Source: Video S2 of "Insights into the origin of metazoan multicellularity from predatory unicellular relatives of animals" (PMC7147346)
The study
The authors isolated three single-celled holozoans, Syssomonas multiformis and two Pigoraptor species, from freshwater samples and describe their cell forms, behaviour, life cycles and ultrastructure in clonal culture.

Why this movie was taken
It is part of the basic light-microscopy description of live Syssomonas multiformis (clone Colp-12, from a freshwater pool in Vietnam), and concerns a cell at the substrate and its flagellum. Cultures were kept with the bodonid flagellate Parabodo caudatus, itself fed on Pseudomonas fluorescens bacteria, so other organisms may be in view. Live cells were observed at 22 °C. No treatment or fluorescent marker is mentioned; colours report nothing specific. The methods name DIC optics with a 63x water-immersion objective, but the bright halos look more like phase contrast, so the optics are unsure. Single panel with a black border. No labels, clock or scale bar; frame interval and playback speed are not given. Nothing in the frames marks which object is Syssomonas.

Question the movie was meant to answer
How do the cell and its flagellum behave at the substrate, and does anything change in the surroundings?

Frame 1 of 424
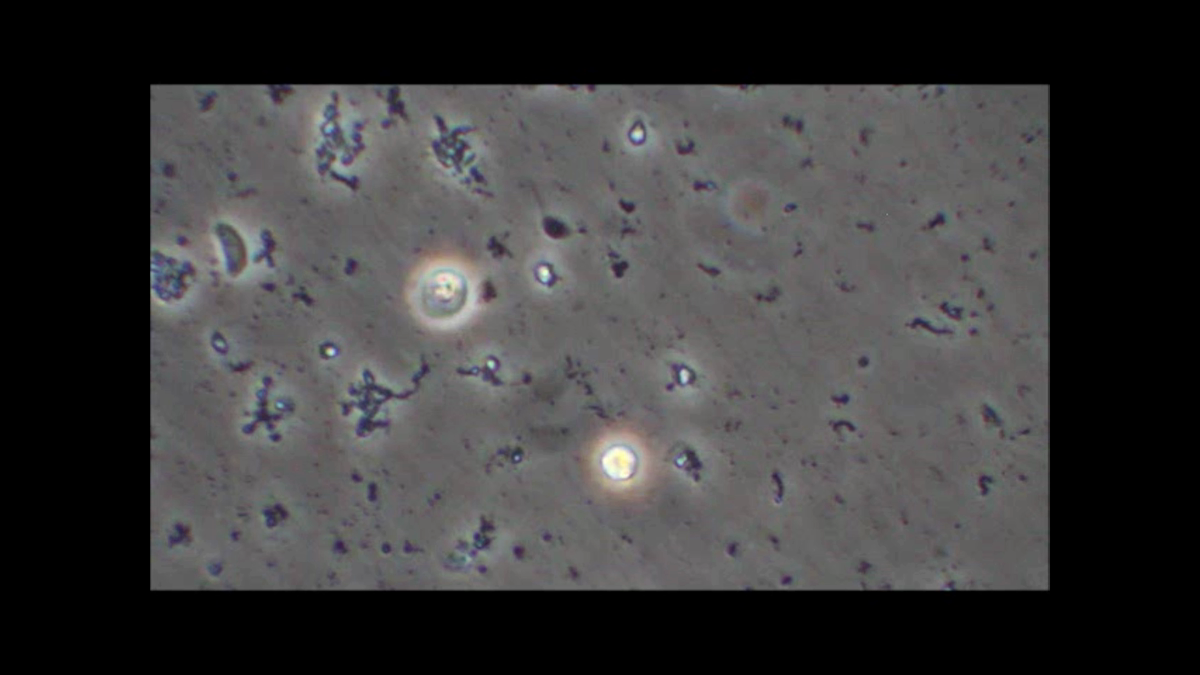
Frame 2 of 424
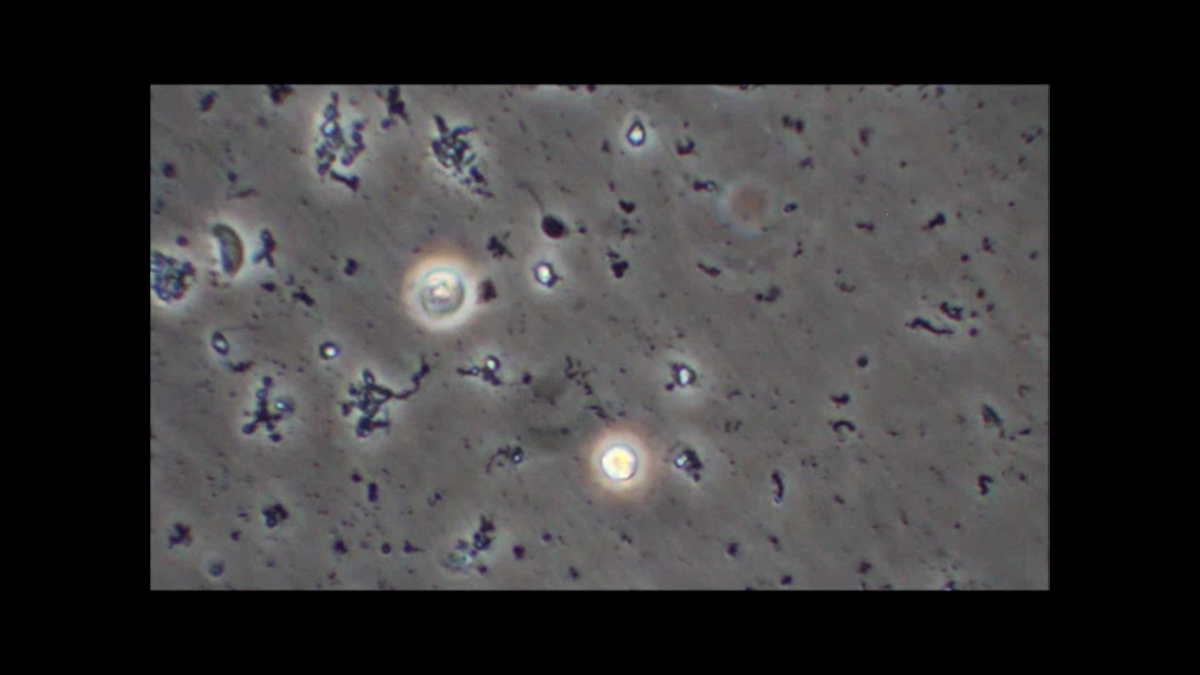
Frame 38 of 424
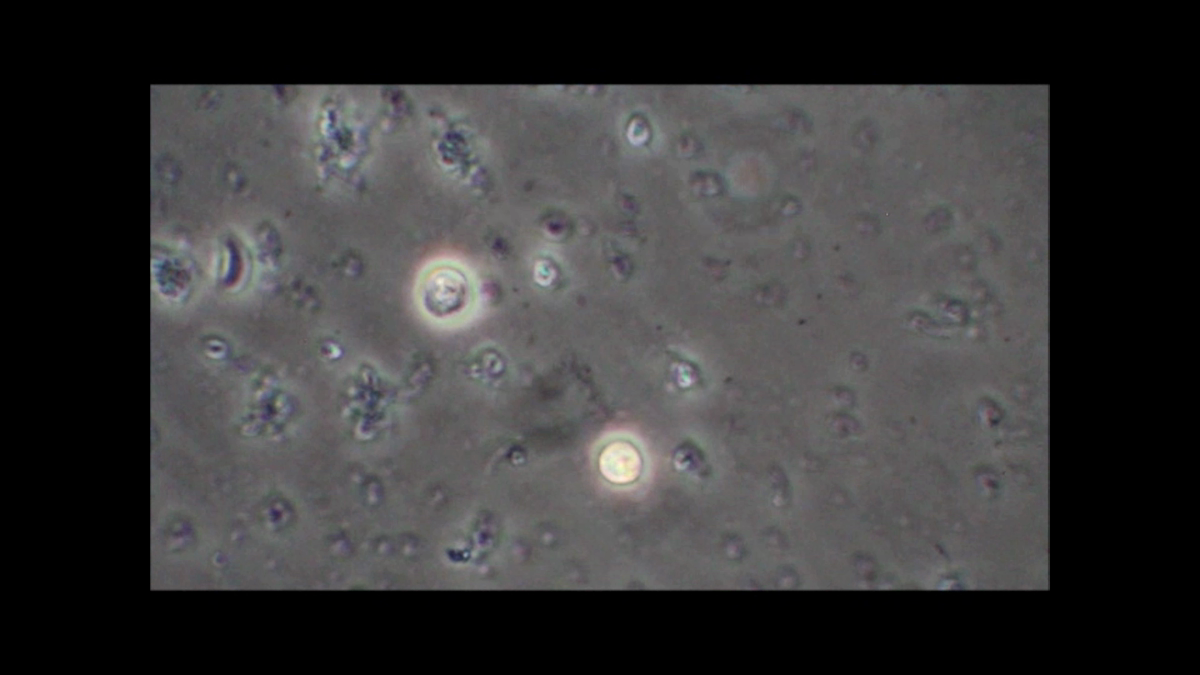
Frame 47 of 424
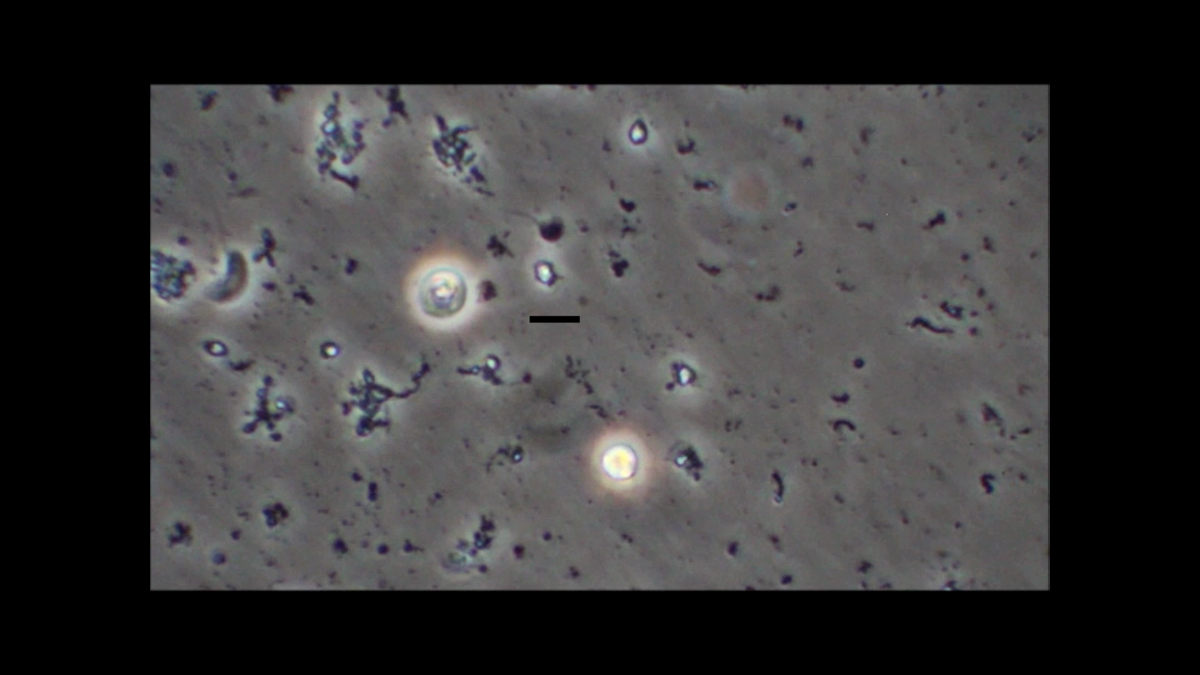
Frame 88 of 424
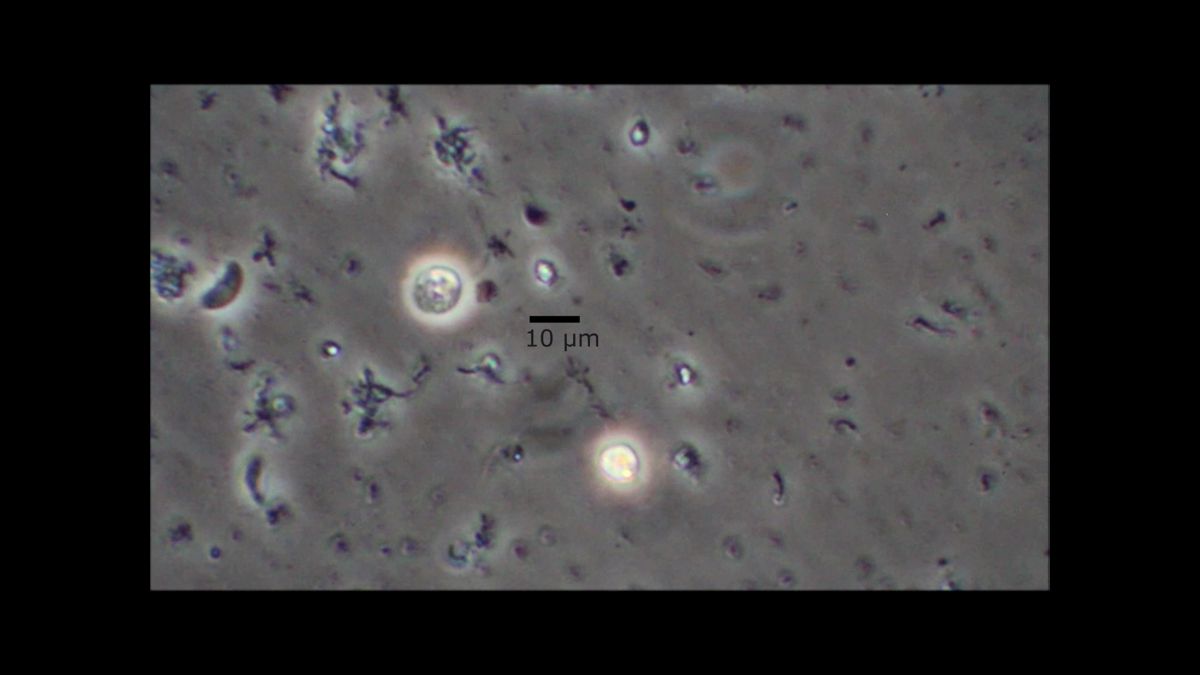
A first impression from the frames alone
The larger cell slowly creeps about 3 µm while beating, in the direction flagellar thrust would push it. Seen: by eye on the close-ups, the gap between the cell's centre and the fixed dark granule widens from roughly 9 µm (frame 1) through about 10 µm (frame 193) to about 11.5-12 µm (frames 350-423). Neighbouring film bacteria keep their spacing, so the earlier reading that the cell simply stays put is incomplete. The creep is broadly away from the side where the flagellum points. Known: a posterior flagellum pushes a cell away from the flagellar side. Inference: the anchor yields, or the cell slowly rolls or glides under its own thrust. This places it between swimming and firm attachment.

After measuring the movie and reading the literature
Anchored beating cell slowly creeps and turns
In one movie, a single-celled relative of animals described as attached to the bottom shifts about 4 µm while its beating flagellum swings through about 100 degrees, but a simple backward push from the flagellum does not account for the path.

Missing first: with no resting or immobilised large cell, and body rotation not measured, the cause of the movement cannot be tested here. What follows concerns 1 of 1 large fast-beating cell in one movie.

Syssomonas multiformis is described as attaching to the bottom by its front while its flagellum beats behind it and drives a water current. Does the larger cell stay put, and if not, does it go where its flagellum would push it?

It does not stay put. Film debris, matched directly to frame 1 in sharp frames, moved about 1.5 px up to frame 319; the stage then shifted about 41 px. Against the film the cell moved 0.6-0.7 µm by frame 136, 1.7-1.8 by 228, 2.8-3.1 by 318 and 3.9-4.5 by 423. The gap to the granule rose from 8.8 to 11.5 µm, as the first reader said. The path is not smooth: it starts about 2 px the other way, jumps and partly returns near frame 88, is uncertain by 4-6 px in defocused frames, and its last step rests on two frames.

The direction is less simple than claimed. Maps of fast flicker show the fan turning clockwise by about 100 degrees. The creep goes left, up-left, then up, skewed 40-70 degrees from pure thrust in the main steps, and 104 degrees in one defocused step by one estimator. Thrust alone explains 16-24% of the track and a straight drift with no flagellum 80-83%. Thrust plus a sideways or pivot term reaches 89-91%, too small a gain to decide with 15 bins and fan angles read by eye.

The smaller neighbour speaks against thrust: it shifts about 1.8 µm toward its own flagellar side, close to the refutation the first reader named. Tilt or shape change may contribute there.

I rate off-axis flagellar force on a loosely adhering cell (about 40%) level with non-flagellar movement such as adhesion or shape change (about 40%). The first fits a flagellum that leaves the cell laterally and cells that rotate when swimming; the second fits the neighbour. In Video S4 one weakly moving flagellum swings widely with no visible body shift, not a matched control; 0 of 3 other movies repeat the case.

The source passages read and Fig. 2e do not report creep or turning; the Fig. 1 scheme was not opened. Choanoflagellate daughter cells gliding on the bottom are published, so this is a modest new case of a known kind.

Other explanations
1. Pure thrust pushing the cell straight back (first reader). For: in the four main steps motion is on the side away from the flagellum. Against: R2 0.16-0.24, skew 40-70 deg (104 deg in one defocused halo step), neighbour moves the other way. About 10%.

2. Non-flagellar movement (adhesion relaxing, amoeboid shape change, tilt of a sphere). For: 1 of 1 neighbour with a weaker, intermittent sweep shifts 1.8 µm, down while its flagellum points down and later right, toward its own flagellum; straight drift fits the large cell at R2 0.80-0.83; the species has amoeboflagellate stages. Against: no lobopodia seen on the large cell by eye; its heading turns with its fan. About 40%.

3. Focus, threshold or registration artefact. For: halo changes with focus, estimators differ by 4-6 px in defocused frames. Against: in focus-matched sharp frames the estimators agree within about 3 px, and film bodies move about 1.5 px while the cell moves about 15 px by f318. Under 5% for the whole effect; 0.5-0.8 µm of its size could be bias.

4. Drag from ambient flow or passing swimmers. For: other bodies move nearby. Against: film debris stays put and the two cells move in different directions. About 5%.

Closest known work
PMC6787020 (opened in passages), nearest: daughter cells of the choanoflagellate Diaphanoeca grandis do not swim but glide along the bottom at up to 60-70 µm/min. Same: a flagellated animal relative moving on the substratum. Left as new: another species, a cell called attached, a shift of only about 4 µm, and the flagellar axis turning meanwhile.

PMC7147346 (opened in passages, source): same movie; temporary attachment and beating, no displacement or turning found.

PMC12423646 (opened in passages): review of flagellate fluid dynamics, tethered versus free swimmers and feeding currents; no creeping attached Syssomonas in passages read.

PMC10004597 (not opened, search opening only): beads driven by an attached flagellum with varied attachment geometry; a lead for off-axis propulsion.

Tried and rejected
Chained template tracking drifted through focus changes; replaced by direct matching to frame 1 in sharp frames. A first cell track started at wrong coordinates; discarded. Frame-to-frame phase correlation was biased by static background and recovered 18 of 41 px of the stage shift, so frames 386-422 were not used. The automatic fan-angle peak followed one arm of the fan, so the bisector was read from the kymograph. Checks gave no result and were rerun as 21-22 and 33. Pure thrust and pure pivot are insufficient alone. Not run: body-rotation tracking, model comparison with hold-out, numeric tracking in other movies. No physical speed is given because frame timing is unknown.

